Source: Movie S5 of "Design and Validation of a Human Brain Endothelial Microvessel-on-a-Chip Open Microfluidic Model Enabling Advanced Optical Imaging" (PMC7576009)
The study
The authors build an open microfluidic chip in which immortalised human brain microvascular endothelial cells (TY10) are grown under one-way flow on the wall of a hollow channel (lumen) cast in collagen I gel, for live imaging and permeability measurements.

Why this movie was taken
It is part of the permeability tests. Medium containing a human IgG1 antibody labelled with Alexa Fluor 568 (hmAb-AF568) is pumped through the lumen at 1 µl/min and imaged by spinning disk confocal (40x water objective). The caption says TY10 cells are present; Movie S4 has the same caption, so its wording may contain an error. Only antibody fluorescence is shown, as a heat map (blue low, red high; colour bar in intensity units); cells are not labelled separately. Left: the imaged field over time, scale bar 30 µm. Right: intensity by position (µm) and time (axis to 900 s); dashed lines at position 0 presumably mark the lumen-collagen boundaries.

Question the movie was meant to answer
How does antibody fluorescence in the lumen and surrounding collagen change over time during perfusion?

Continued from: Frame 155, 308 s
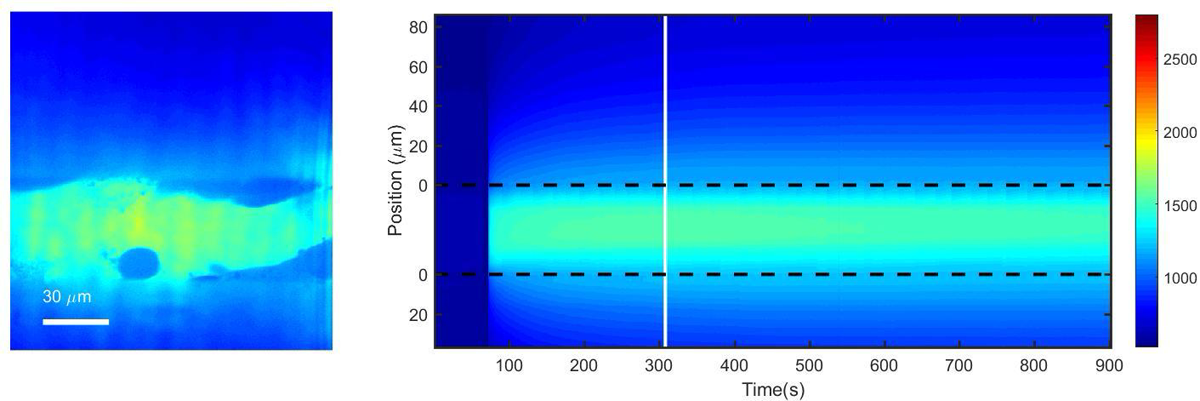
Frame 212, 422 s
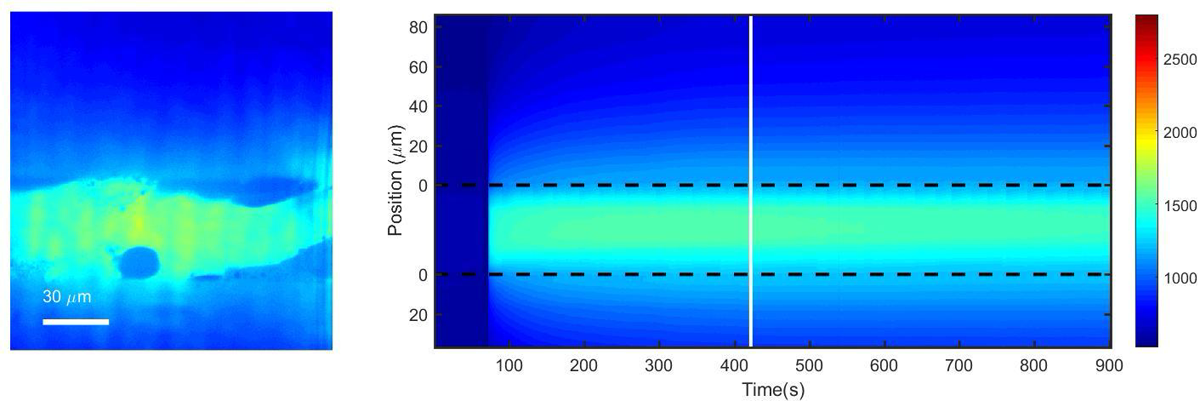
The system is approaching a quasi-steady state, with antibody entry into the collagen nearly balanced by outward spread. Over 114 s the lumen stays almost constant and the gel near the wall gains only about 1%, while the faint outer halo still creeps several micrometres outward. By about 350 s after arrival, IgG diffusing at 40 µm²/s could have spread some 200 µm, well beyond the roughly 80 µm of gel in view. The nearby gradient can therefore look settled while antibody continues to move through it into more distant collagen. Bleaching in the gel, which unlike the lumen is not refreshed by flow, could also hide some gain.

The lower wall layer continues to fill, and its contrast with the gel behind it is now about half of what it was at 194 s. It barely moves any more. This looks like a second, slower loss of exclusion after that of the upper cell, yet no plume appears behind it.

The step at the wall persists, consistent with a partial lining, although lower antibody capacity in collagen remains possible. The tapered body, the strip along the upper wall and the lower oval still exclude antibody, the oval at an unchanged level. The filled upper cell's remnants stay attached.

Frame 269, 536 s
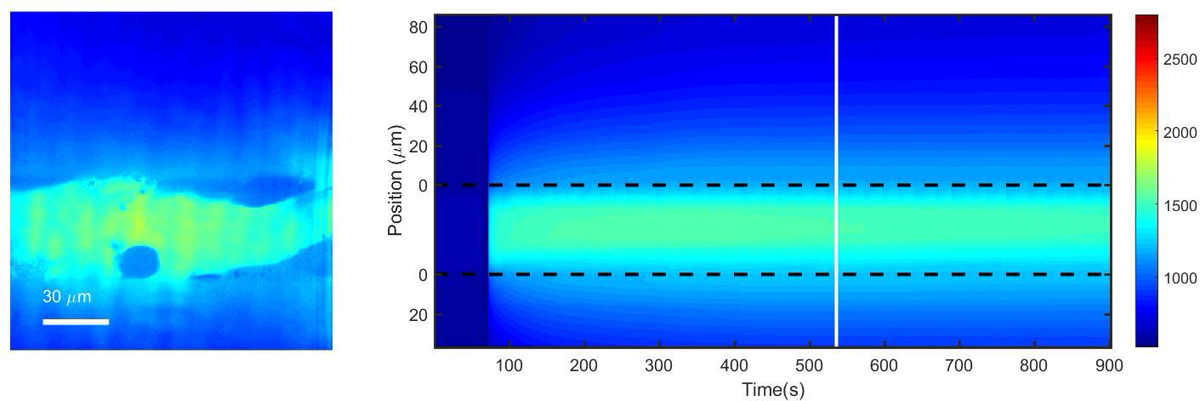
The microvessel stays in a quasi-steady state: over 114 s the antibody gradient in the collagen advances by no more than a few micrometres, and its contours in the plot run almost level. Entry at the wall is still nearly matched by spread into gel beyond the field.

The lumen now declines slightly: its brightest contour in the plot narrows toward the channel axis, a loss of about 1%. Flow replaces the fluid within a fraction of a second, so bleaching in place is an unlikely cause. Slow drift in illumination or focus is more plausible, though slightly more dilute inflow is possible. If illumination fell, level contours in the gel could hide a small continuing gain.

The lower oval and tapered body still exclude antibody more than seven minutes after arrival, which supports intact cells, though neither is identified by a label. The process beside the lower oval keeps lifting and shortening toward it, so this body is probably still rounding up. At the tapered body's far tip, signal begins to replace the dim edge, as if the tip were drawing back by about a micrometre. The wall strip and the filled cell's remnants persist, and the gel shows no new leak.

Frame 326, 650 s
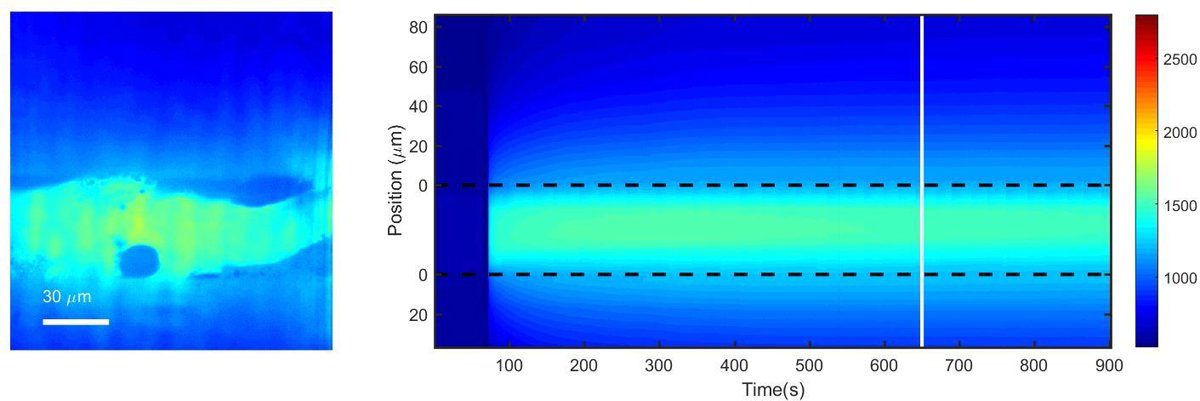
The microvessel remains in its quasi-steady state: over 114 s the collagen gradient barely moves and no plume appears. The lumen continues its slight decline, with the brightest contour in the plot closing on the channel axis near 575-580 s. This still suits slow optical drift or marginally more dilute inflow better than a change in the cells.

Above the pre-arrival background, the gel just outside the upper wall holds roughly 55-60% of the lumen's signal. Dilute collagen usually occupies only a few percent of its volume, so exclusion by fibres alone would probably not lower IgG this much. A partial lining that slows entry could explain the difference, but so could diffusion away through the gel and averaging along an uneven wall.

The tapered body draws back its far tip by about another micrometre, and antibody fills the space it leaves. The gel behind the tip does not brighten, so the retreat has not opened a visible leak. The lower oval still excludes antibody; its top edges slightly farther into the lumen and its process continues to shorten, which fits a slowly rounding cell, though a small focus drift remains possible. The wall strip also persists.

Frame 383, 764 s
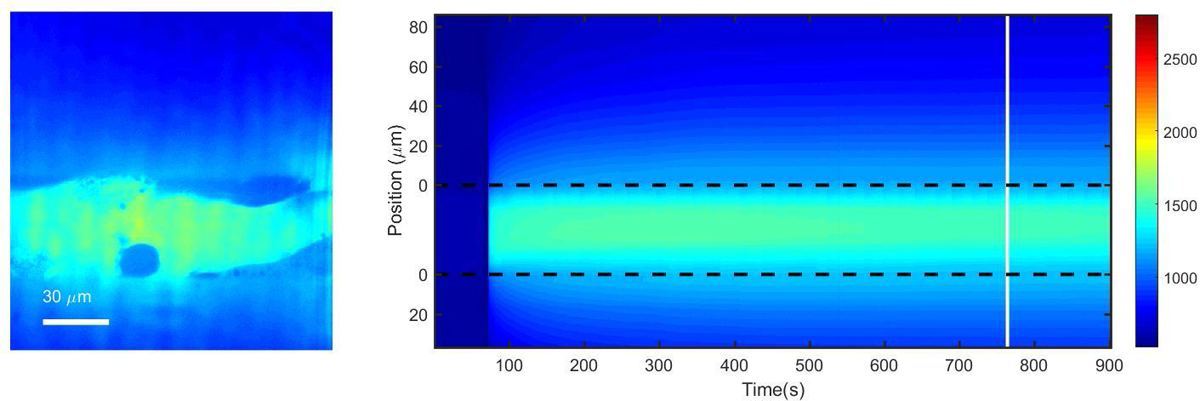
The microvessel stays in its quasi-steady state, with antibody entry into the collagen still nearly matched by spread into gel beyond the field. Over 114 s the gel contours run almost level and the lumen shows at most a very slight further decline, so any breakdown of the wall is too slow to see here. Because the nearby gel is already loaded, its level now says little about how fast antibody crosses; the early rise after 72 s carries most of that information.

The cells on the wall are not still, however. The tapered body's far tip withdraws by about another micrometre and its end becomes blunter, with signal filling the space it vacates. Since the body's interior stays dim, a cell retracting an edge while keeping its membrane closed fits better than a cell filling from one end. The gel behind the tip does not brighten.

The lower oval also still excludes antibody more than eleven minutes after arrival, and the thin strip along the upper wall remains dim. The lower wall layer stays partly filled and has nearly stopped moving. The filled upper cell's granular remnants stay attached.

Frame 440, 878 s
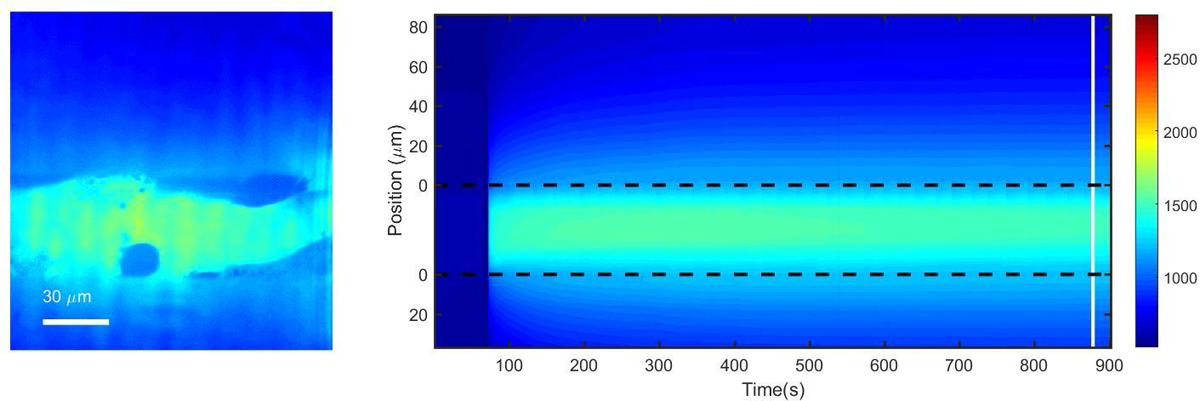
The microvessel ends close to steady state: over 114 s the antibody gradient in the collagen barely moves, its contours stay nearly level to the end of the plot, and the lumen holds almost constant. Entry is still nearly matched by spread beyond the field, and the gel shows no new leak about 13 minutes after arrival.

The tapered body withdraws its far tip a little more, making 4-5 µm since about 422 s, while its interior and the gel behind it keep their levels. The lower oval becomes slightly more angular on its lumen side but stays dim, its top now almost 5 µm farther into the lumen than at 74 s. Living cells slowly rounding or retracting under flow could do this while keeping their membranes closed, though a small focus drift remains possible. The thin wall strip also still excludes antibody, and the filled upper cell's granular remnants remain attached.

Overall, antibody filled the lumen within seconds and loaded the gel over minutes, so this wall did not hold it back completely. Cell-like bodies and the persistent step fit a partial, leaky lining, but without a cell label or cell-free comparison here, the endothelium's share of the resistance remains unknown.

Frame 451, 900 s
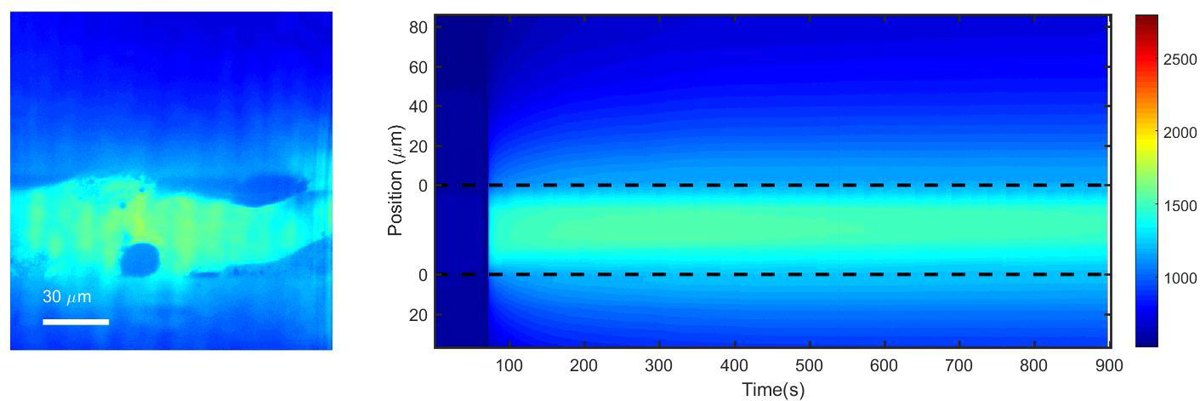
The microvessel does not visibly change over these last 22 s: the lumen, the fading antibody gradient in the collagen and the step at the wall all hold. IgG diffusing freely at about 40 µm²/s could move roughly 40 µm in this time, so the still profile is probably a dynamic balance, with antibody continually entering near the wall and passing on into gel beyond the field.

The lower oval, tapered body and thin wall strip still exclude antibody, and the filled upper cell's remnants remain attached, so no further cell fails and no new leak opens before recording ends. The slight angularity of the lower oval noted at 878 s does not progress, so it gives no sign of ongoing rounding or detachment. This stability shows that the wall is not deteriorating quickly, but not how much of its resistance comes from endothelium.

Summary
The model is a human brain microvessel: a perfused channel in collagen, reportedly lined by TY10 cells. Flow renews the lumen almost at once, whereas IgG must pass the wall and spread through the gel mainly by diffusion. The lumen stayed unlabelled until 70 s. From 66 to 70 s it went dark and widened to about 55 µm, probably as a gas bubble passed, and the upper wall then recoiled to its earlier position. Antibody arrived between 70 and 72 s, filling about 70% of its final rise in one step and most of it by 90 s. The collagen brightened smoothly outward, quickly at first and then ever more slowly, approaching a quasi-steady gradient by about 422 s. Entry at the wall was then probably balanced by spread beyond the field.

Several cell-like bodies excluded antibody at first. An upper one filled between about 94 and 116 s, probably through failed membranes. A layer on the lower wall rose 6-9 µm into the lumen between 84 and 194 s, then partly filled by about 422 s. A lower oval, a tapered body and a thin wall strip kept excluding antibody. No plume appeared.

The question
The movie answers the descriptive question clearly. Lumen fluorescence jumped from background to about 1,300 units at 72 s, peaked near 1,600 around 300 s, and later declined by about 3%. Collagen fluorescence rose gradually, was highest near the wall and faded outward; frames at 74, 116 and 422 s show loading, and 422 against 900 s shows near-steadiness. The step at the wall persisted, with the gel just outside at roughly 55-60% of the lumen's signal above background.

It only partly addresses barrier function. The cell-free channel of Movie S3 shows no step, but it used 10 kDa dextran. In Movie S4, which has the same caption as this one, the gel just outside the wall reaches about 40% of the peak lumen signal, against about 55% here by the same measure. This wall may therefore be leakier, though the two lumens filled at different speeds. Blur, flow-driven seepage, entry outside the focal plane and the uncertain caption prevent a reliable endothelial permeability. A cell-free channel with the same antibody and imaging is needed.

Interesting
First, the upper body began filling some 25-30 s after the probable bubble, diffusely and within seconds, then levelled off near lumen intensity. This suggests a cell, or its nucleus, losing membrane integrity. In cultured endothelial cells, bubble contact depolarised mitochondria in 15 of 17 cells, beginning 1-2 minutes later, and has been linked to cell injury and death (PMC3473031), so the bubble is a plausible cause, but nothing here reports it directly. I am confident of the filling, less of the cause. Nuclear, membrane and viability dyes, with and without a bubble trap, would test it.

Second, the lower wall layer advanced into the lumen before it admitted antibody. Swelling followed by slow membrane failure is possible, as is a layer lifting from the gel. The movement is certain and its cellular identity moderately likely; labelled membranes would decide.

Third, the bodies that stayed dim changed shape. The lower oval became taller as a side process shortened toward it, and the tapered body withdrew its tip by 4-5 µm without brightening of the gel behind. Both fit living cells retracting. Confidence is moderate, because focus may drift; z-stacks and junction staining would show whether such retraction opens gaps.

